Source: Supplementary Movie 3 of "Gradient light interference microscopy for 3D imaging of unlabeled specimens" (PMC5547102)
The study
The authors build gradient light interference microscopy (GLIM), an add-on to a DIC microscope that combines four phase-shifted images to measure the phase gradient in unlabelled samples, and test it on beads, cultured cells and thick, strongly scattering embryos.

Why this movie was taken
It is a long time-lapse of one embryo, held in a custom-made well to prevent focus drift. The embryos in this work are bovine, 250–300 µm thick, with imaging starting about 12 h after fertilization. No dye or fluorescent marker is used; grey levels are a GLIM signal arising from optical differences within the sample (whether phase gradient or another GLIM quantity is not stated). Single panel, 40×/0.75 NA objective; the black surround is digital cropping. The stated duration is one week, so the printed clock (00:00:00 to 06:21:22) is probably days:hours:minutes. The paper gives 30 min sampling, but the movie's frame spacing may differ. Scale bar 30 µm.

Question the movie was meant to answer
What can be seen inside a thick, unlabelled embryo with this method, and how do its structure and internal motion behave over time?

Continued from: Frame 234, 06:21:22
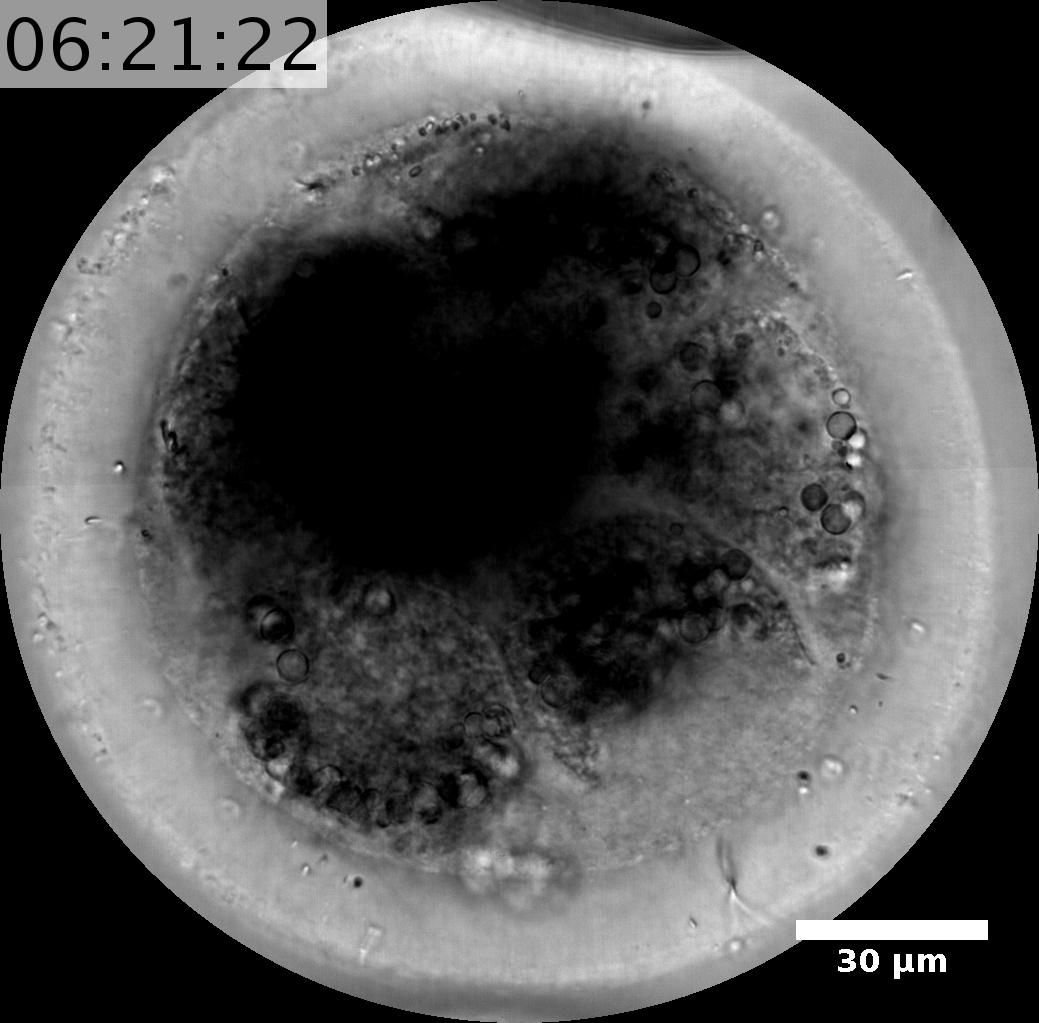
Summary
A bovine zygote divides using maternal stores until its own genome takes over, and its cytoskeleton moves mitochondria and lipid droplets around. This embryo, probably a zygote, began as one cell in its zona pellucida. Its droplet-rich cytoplasm withdrew from parts of the cortex, then refilled them from about 09:37. Between 14:27 and 15:25 it furrowed directly into at least three blastomeres, pinching off a probable fragment. A second, nearly synchronous round, between 01:05:07 and 01:05:41, left at least five visible profiles and probably six.

No later division was seen, although 27.5 h went unrecorded and cells may lie out of plane. By 02:23:18 the cells had rearranged around a dark, out-of-focus one; by 03:17:30 several had clear cortical zones and somewhat larger droplets. Droplets then stopped moving in the right and lower-right cells, which lost their outlines between 04:08:45 and 04:09:19. The lower-right cell swelled, squeezed its neighbours and probably burst by 04:12:08. The others lost their rims abruptly in turn, by 04:22:29. Afterwards the remains only drew in by about 0.04 µm per hour. No morula or blastocyst was recognizable. Late dimming also affected the cell-free zona and was not biological.

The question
The movie answers it partly. Without labels, it shows the zona, perivitelline space, blastomere borders, probable lipid droplets, granular cytoplasm and a sperm-like body (00:00:00, 01:09:55, 03:17:30). It also follows cleavage, cell rearrangement, organelle redistribution and degeneration over days. Internal motion proved the most informative readout: droplet patterns changed within 17–35 min in living cells, became nearly fixed about three to five hours before four of the blastomeres lost their rims, and stayed fixed afterwards. Stillness was thus an early sign of failure, not just a mark of death.

Pronuclei, nuclei and spindles were not resolved, and the centre stayed dark or blurred, almost black by 05:17:36 and 06:21:22. One plane cannot give a reliable cell count, and the frame spacing limits measurement of transport.

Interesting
The first cleavage gave at least three blastomeres and a probable fragment within an hour. In cattle such divisions usually follow polyspermy and misplace whole parental genomes (PMC9528162), which could have contributed to arrest here. I am fairly confident of direct cleavage, but not of its cause. Frequent z-stacks with live DNA and tubulin labels, then single-cell sequencing, would test it.

Organelles left the cortex twice: reversibly in the zygote, and again in stalled blastomeres, where droplets also enlarged, motion stopped and one cell swelled and probably burst. The same cytoskeletal process could act in both, or the later one could be early failure. The order is clear; its cause is not. ATP and mitochondrial reporters with a membrane-integrity dye would show whether energy loss comes first.

Blastomeres failed hours apart, each within about half an hour, suggesting that they differ in damage or reserves, or that one rupture harmed its neighbours. I am fairly sure of the order, unsure of the cause. Viability and caspase reporters, ablation of single blastomeres, and unilluminated sibling controls would help.

